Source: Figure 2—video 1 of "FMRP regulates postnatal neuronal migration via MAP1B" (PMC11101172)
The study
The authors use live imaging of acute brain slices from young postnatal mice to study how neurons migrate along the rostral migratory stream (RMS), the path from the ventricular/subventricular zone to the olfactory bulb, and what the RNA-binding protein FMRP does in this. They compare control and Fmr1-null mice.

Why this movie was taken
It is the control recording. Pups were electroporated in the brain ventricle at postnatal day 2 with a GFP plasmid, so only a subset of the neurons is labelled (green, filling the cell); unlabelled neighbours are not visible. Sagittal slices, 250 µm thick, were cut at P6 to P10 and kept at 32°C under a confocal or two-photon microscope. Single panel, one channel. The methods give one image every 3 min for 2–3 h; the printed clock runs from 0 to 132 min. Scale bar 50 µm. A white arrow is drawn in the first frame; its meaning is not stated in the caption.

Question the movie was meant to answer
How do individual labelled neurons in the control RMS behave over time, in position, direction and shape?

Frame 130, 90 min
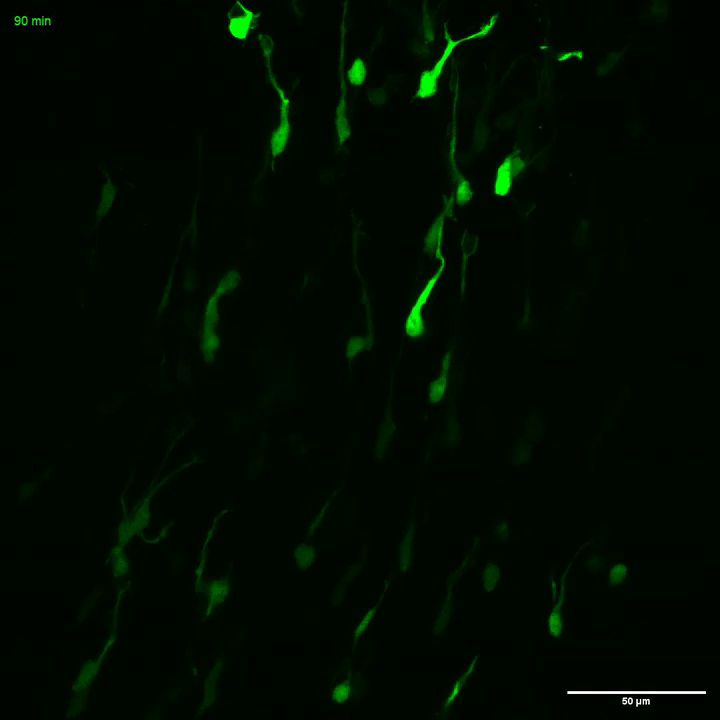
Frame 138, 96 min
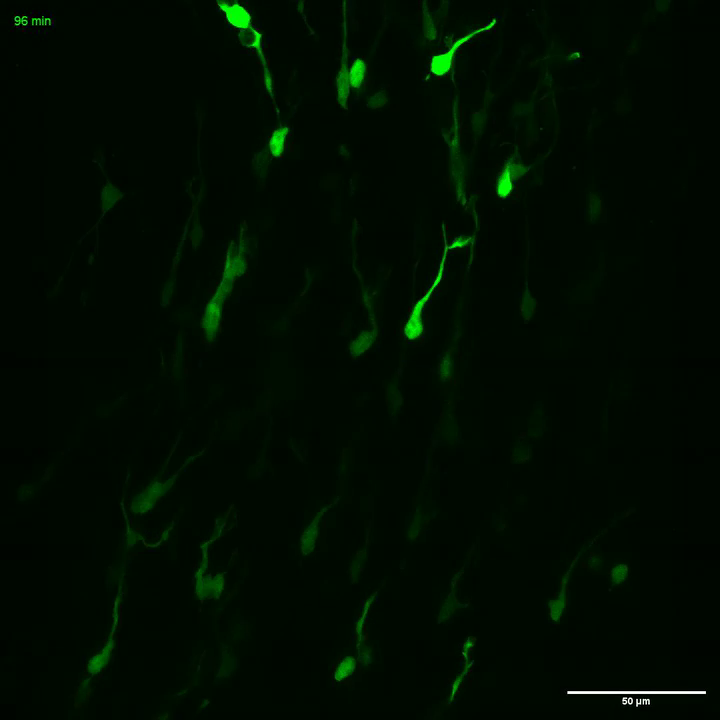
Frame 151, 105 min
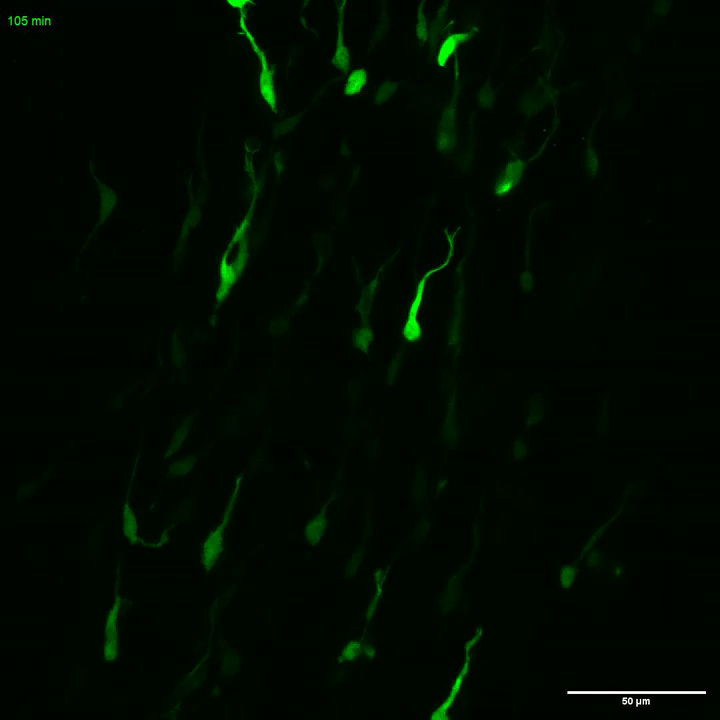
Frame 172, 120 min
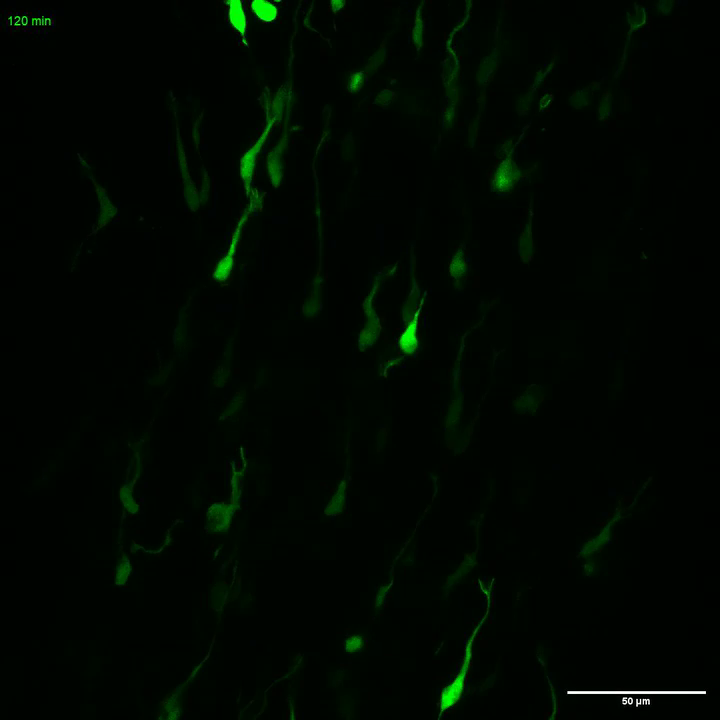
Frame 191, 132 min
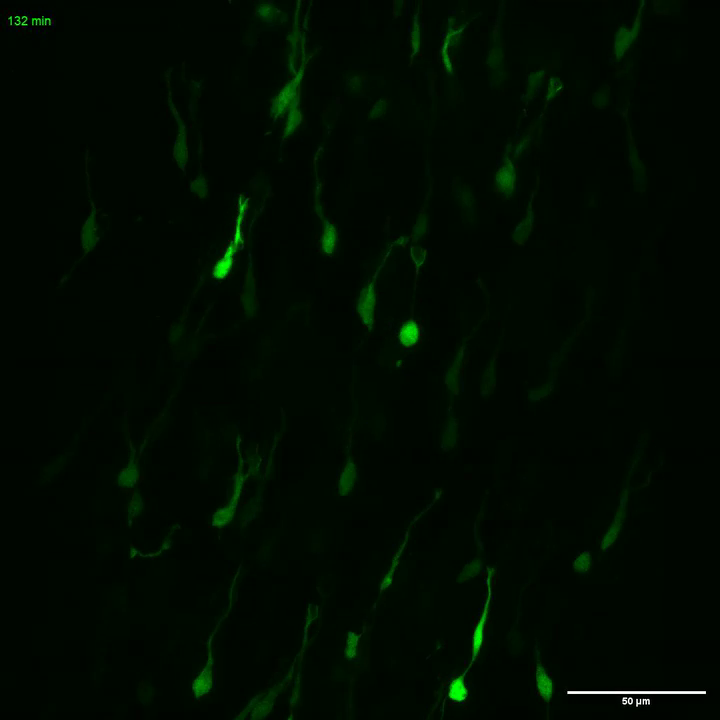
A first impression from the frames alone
The stalled follower loses its old process as a neuron passes, then grows a new cup-shaped cone in that neuron's wake. Seen: the follower's long process shortens by 117-120 min, when a dim soma lies just ahead of it. That soma then moves on. At 129 and 132 min the follower's new thin process ends in a cup that opens towards the rear of the dim soma, several micrometres behind it and on the same line. The notes treated the passing and the regrowth separately. Inference: a passing neuron may reset a stalled neighbour's polarity, by contact-induced collapse and then by offering a moving substrate or cue. Alternatively, the cup and thin shaft could be a trailing process of the dim cell, or the timing could be coincidental.

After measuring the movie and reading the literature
Stalled neuron withdraws its arm as another passes
In a mouse brain slice, one stalled young neuron pulled in its front arm while another neuron slid by, and a thin arm with a cup-shaped tip then appeared behind the passer; but the same neuron had kept its arm through an earlier close passing, so the passing is not shown to be the cause.

The causal claim comes first: it is not supported. In the one cell concerned, loss of the leading process followed 1 of 2 clear passing episodes, and the full sequence was seen in 0 of 3 other movies (one region inspected in each, all Fmr1-null). Tests that could settle it (many passings against shuffled times, depth, two colours) cannot be run here.

The events themselves are largely real. A neuron in the rostral migratory stream rests while its leading process probes ahead. The bright follower's body hardly moves from 66 min to the end. Its process, 41 µm long at 111 min, is 29 µm at 114, 16 at 117 and gone by 123, with no drift. A brief rear process appears and withdraws. From 126 min a thin shaft with a cup-shaped tip approaches the rear of the dim passer, the gap falling from 10.1 to 2.5 µm.

Two details differ from the first report. Withdrawal begins while the dim body is beside or behind the follower, not ahead. And a second dim body sits near the follower's tip at 108-117 min.

The cup is probably, not certainly, the follower's. Its shaft meets the follower's apex at 129 and 132 min, but is very faint, and at 126 min it stands beside a separate stub. A dim neuron's cup had emerged from behind the same cell before.

Against passing as the cause: at 75-93 min another neuron slid its cup and body along the follower's process, merging with it in the image, and the process stayed long.

Against my own reading: an earlier shortening, at 24-30 min, was not neighbour-free. The tip had just separated from the neuron ahead, faint smudges lay nearby, and by 36 min the process had regrown to that neuron's rear. In fig3-video1 a process also came to end at a passer's rear, without collapse. Regrowth toward a neighbour's rear is thus better supported than collapse by contact, though a shared track explains it equally well.

The paper tracks nuclei and centrosomes only. Phasic collapse and extension of these growth cones is published (PMC10924819). I found no report of a passer resetting a stalled neighbour; what remains new is one ambiguous example.

Verdict: a well-resolved example of a known leading-process cycle in crowded traffic.

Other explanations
1. Contact with the passer causes the collapse (about 12%). For: timing in 1 of 2 episodes. Against: no collapse at 75-93 min; the passer's process already lay alongside from about 93 min; a second dim soma is an equal candidate; no collapse at the passing in fig3-video1.
2. A new tip follows a neighbour's rear as a substrate, without that neighbour causing the loss (about 30%, compatible with the main explanation). For: gap closes 10.1 to 2.5 µm; the tip also regrew to the rear of the neuron ahead at 30-36 min; one partial parallel in fig3-video1. Against: all these processes point along the same tract, the late event has three time points, and in fig3-video1 regrowth began before the passing.
3. Loss of contact with a departing neighbour causes shortening (about 15%). For: separation by 27 min precedes shortening. Against: at 108-114 min no such separation could be established.
4. The cup belongs to another dim cell under the follower (about 28%). For: low brightness, separate stub at 126 min, faint blob at 117 and 129-132 min, and another dim cell's cup emerged from behind this follower at 66-75 min. Against: shaft meets the follower's apex at 129 and 132 min.
5. The cup is the dim passer's trailing process (under 5%). Against: its shaft runs back to the follower and its rim approaches the passer.
6. Rounding before division (about 5%). Soma area 31-44 µm² at 84-132 min without sustained rise; no division before the end.
7. Artefact: drift excluded; saturation and overlap hide the moment of contact.
Rivals overlap, so the figures need not add to 100%.

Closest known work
NEAREST: PMC10924819 (opened at matching passages): leading-process growth cones of V-SVZ migrating neurons extend and transiently collapse in alternation with somal movement; in slices of injured cortex they repeatedly expand and retract. Same: loss and return of the leading tip. Differs: not tied to a passing neuron; collapse there is phasic or induced by chondroitin sulphate.
PMC7838331 (opened at passages): leading process stays highly motile while the soma is stationary. Same in general; no passing event.
PMC12140228 (opened at passages): neuroblasts in chains adhere to one another; model of collective movement. Related to a neighbour as substrate; no collapse on passing.
PMC4422745 (opened at passages): leading process branching in RMS slices.
PMC2780296 (opened at passages): cells move differently within stable chains; reference list gives Coskun 2007 on process retraction before cytokinesis (title only).
PMC4398973 (search abstract only): contact inhibition of locomotion in fly haemocytes.
LEFT AS NEW: one example in one cell of near-complete loss, brief rear process and a cup appearing behind a passer. My searches found no report of a passer resetting a stalled RMS neighbour.

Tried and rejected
Drift and splice artefact. Automated length fails when the process breaks or merges (18-21, 48, 63-69, 78-90, 108 min); not used there. Pre-mitotic rounding: no sustained area rise. Brightness alone could not assign the cup. My first claim that the 24-30 min shortening had no neighbour passing was withdrawn after a high-gain check. Another bright cell (x about 510, y about 190) lost its process at 84-87 min with a dim soma beside it since about 69-72 min; it could count for contact or for coincidence and is left uncounted. Fig2-video2 and fig5-video1 regions gave no clean passing. Time-shuffled test not run: no power.

